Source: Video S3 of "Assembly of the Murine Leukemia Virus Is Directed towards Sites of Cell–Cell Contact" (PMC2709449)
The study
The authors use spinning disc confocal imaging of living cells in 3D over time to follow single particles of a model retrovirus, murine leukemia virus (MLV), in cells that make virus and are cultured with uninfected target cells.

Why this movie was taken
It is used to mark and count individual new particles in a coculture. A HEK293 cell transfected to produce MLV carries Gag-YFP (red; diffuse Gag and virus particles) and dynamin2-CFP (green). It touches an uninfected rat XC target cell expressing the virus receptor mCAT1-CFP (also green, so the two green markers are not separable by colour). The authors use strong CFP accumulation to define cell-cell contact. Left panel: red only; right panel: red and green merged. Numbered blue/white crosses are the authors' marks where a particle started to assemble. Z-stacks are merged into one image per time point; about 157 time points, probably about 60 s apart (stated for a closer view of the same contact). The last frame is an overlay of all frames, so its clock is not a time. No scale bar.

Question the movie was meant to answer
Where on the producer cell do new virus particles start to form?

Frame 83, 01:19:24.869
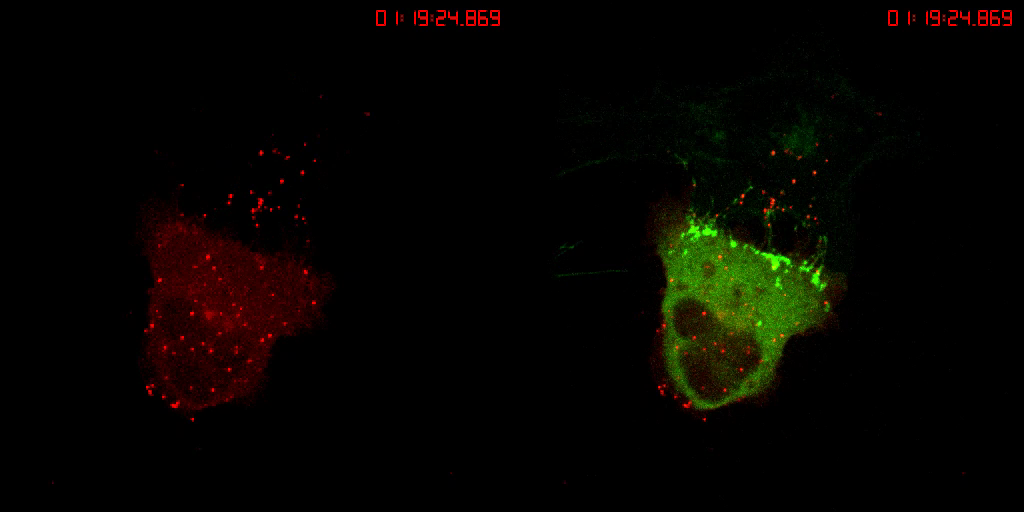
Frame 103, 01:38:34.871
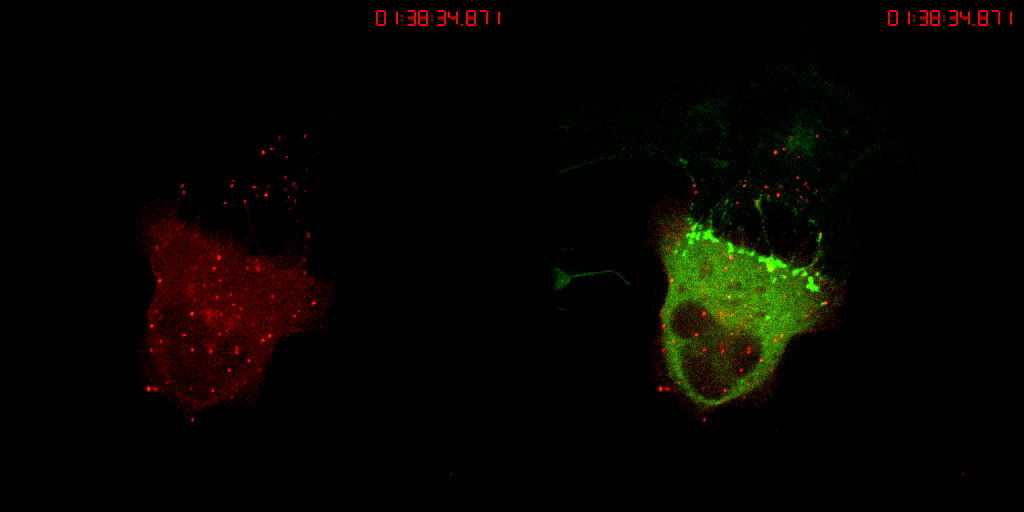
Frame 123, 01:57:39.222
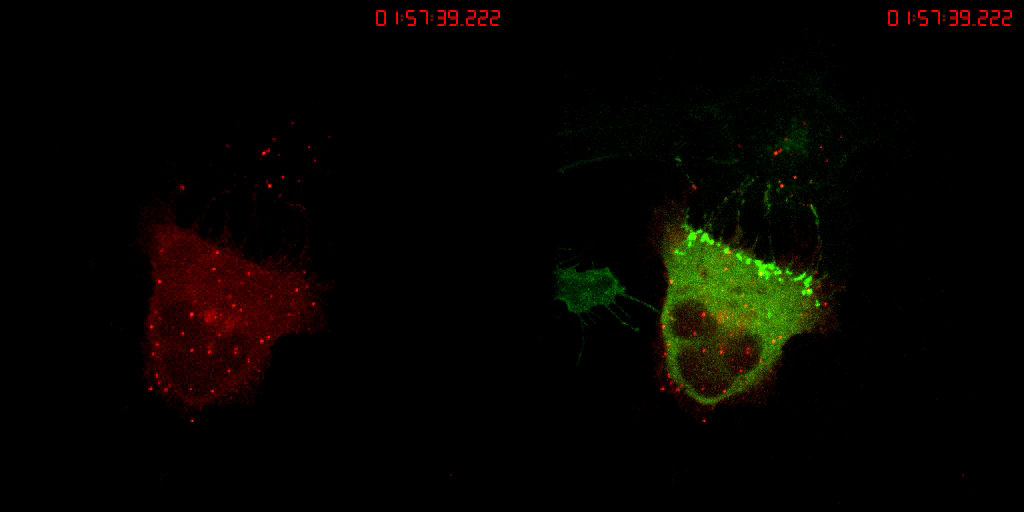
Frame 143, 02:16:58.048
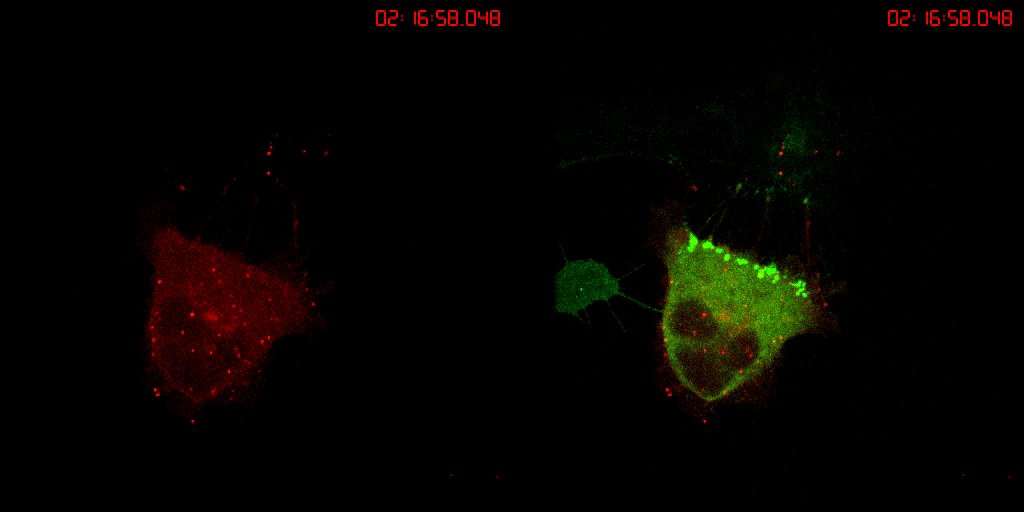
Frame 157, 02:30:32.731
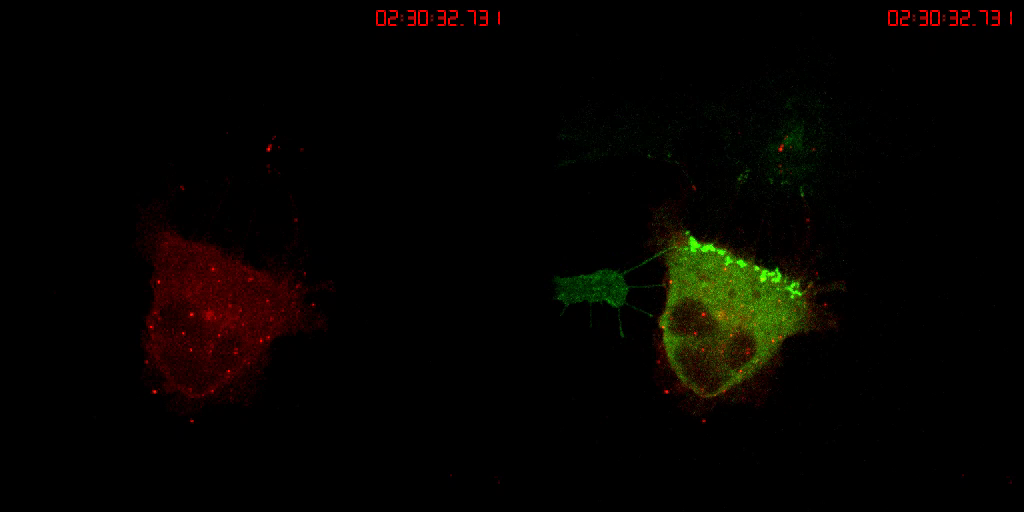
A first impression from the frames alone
The contact CFP patches follow the receding producer and outlive the bridges: possible tearing off or uptake of target membrane by the producer. Seen: as the gap opens, the strong CFP patches stay on the producer's margin, retreat with it and condense into round clumps, while the CFP strands leading to the target fade. From about 65-70 min, CFP spots also trail from the middle patch into the producer's body. Established: the receptor mCAT1-CFP is made by the target, not the producer. Inference: if the patches are mCAT1, target membrane has stayed on the producer or been taken up by it (trogocytosis or trans-endocytosis), held by Env. If they are dynamin2, then dynamin2 rather than receptor marks the contact late on. The two readings have opposite consequences for using CFP to define contact.

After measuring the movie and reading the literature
Contact spots stay behind when cells separate
When one virus-making cell and its neighbour pull apart, bright spots at the old contact stay on the virus-making cell, and a few comparison movies suggest, without proving, that they are mostly that cell's own dynamin rather than torn-off neighbour membrane.

The claim that needs testing most, which protein stays behind, cannot be settled here: receptor and dynamin2 both carry CFP, and no movie opened shows them in two colours. What follows is one contact plus five comparison movies.

Seen in this movie: as the producer recedes, CFP patches stay on its margin (peak 188 to 212) while CFP in the gap falls from 13.7 to 1.1 grey levels. Bridge CFP withdraws towards the target, leaving Gag-red tethers near the producer. Stable perinuclear and cytosolic CFP argue against simple bleaching, although the thin target lamella does fade.

Several details of the first reading fail or weaken. Cytoplasmic spots and beaded lines precede minute 65, being present from frame 1 and at frames 20-50. Patches shrink to about half or two thirds, depending on the measure, become only slightly rounder, and are about 30% saturated.

Patches also remain in three of three other HEK293 movies with dynamin2-CFP producers, but only S6 clearly separates, and S4 loses over half its signal. S6 is informative because its target carries Lifeact-CFP, not receptor-CFP: patch signal holds at 0.77-0.96. In S7, with receptor-CFP alone, clumps on the producer side fall to 0.33-0.40 by frame 100 and 0.01-0.05 by frame 155, faster than the target's own median (48.6 to 27.4). S7 has a different target cell, an early drop and incomplete separation. In S5, a clump at a filopodium tip on a neighbouring producer with little visible dynamin-CFP is also gone at the end. I infer that late patches are mainly producer dynamin2 (0.7), with early patches probably mixed.

Tearing or uptake of target membrane is not supported as the main cause, but is not excluded as a minor part. One CFP-rich spot in S7 stays in or on the producer, apart from the target; Fig. S2A shows isolated receptor spots; S12 keeps spots of unknown identity after separation. Nobody has shown that any is internal or severed.

The source paper already describes dynamin-containing endocytic sites that anchor target membrane, shows CFP at the producer edge of this contact (Fig. 4), and CFP spots after separation (Fig. 12A), but pools the labels. What is left is a hint that receptor and dynamin2 part late. It has little bearing on the authors' time-resolved counts, whose last event is at frame 76 (Table S1). Dual-colour labelling would decide.

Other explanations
1. Severed or trans-endocytosed target membrane is the main late patch signal: 0.18. For: CFP continuity is lost while patches remain; S7 has 1 CFP-rich spot in or on the producer, apart from the target, frames 1-151, G/R 1.3-3.1 against about 0.1 for ordinary Gag dots (frame-to-frame identity by local maximum only); S12 has spots left on the producer after separation, of unknown identity; Fig. S2A shows isolated receptor-CFP spots. Against: most S7 receptor clumps do not last; S6 patches occur with no stated tagged receptor. As a minor component about 0.5.
2. Patches still joined to target by bridges too dim to see: 0.10. For: faint tethers to frame 157. Against: gap CFP about 1 grey level and tethers mainly Gag-red.
3. Display, focus, bleaching or saturation artefact: 0.02. Saturation limits amounts and black level flickers early, but stable internal references argue against it.

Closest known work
PMC2709449 (source; opened, in passages plus a 12,000-character stretch) is the nearest paper I opened. Same: dynamin-containing endocytic anchoring areas, and CFP spots on the producer after separation in Fig. 12A. Differs: it pools receptor and dynamin and calls the loss joint down-regulation. Left as new: only the suggestion that the two part company late, with receptor leaving and dynamin2 staying. PMC2628976 (id and identity as its reference 14, Sherer 2007, recalled; tried, not in the open collection, NOT read) may contain more. PMC11031382 (not opened, abstract opening only): trogocytotic receptor transfer from macrophages to T cells, different system. PMC8231098 (not opened): trogocytosis review. Searches found no direct match for uptake of target membrane by a retrovirus producer, which is not proof of absence.

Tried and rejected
General bleaching as cause of bridge fading: rejected by stable references. YFP bleed-through as the S7 spot: rejected by G/R. Onset of cytoplasmic spots at 65-70 min: rejected. Effect on the authors' time-resolved counts after separation: rejected, last counted frame is 76. First target regions in checks were misplaced; the S7 ratios and call-11 'golgi' values are discarded (a check and a check replace them). A check's 'notTarget' mask swallowed the clumps, and its late lamella values reflect the cell moving out of the box; not used. The target median in a check for 'main' includes other cells and is not used. Body-area jump at frames 91-105 in a check is a segmentation failure.

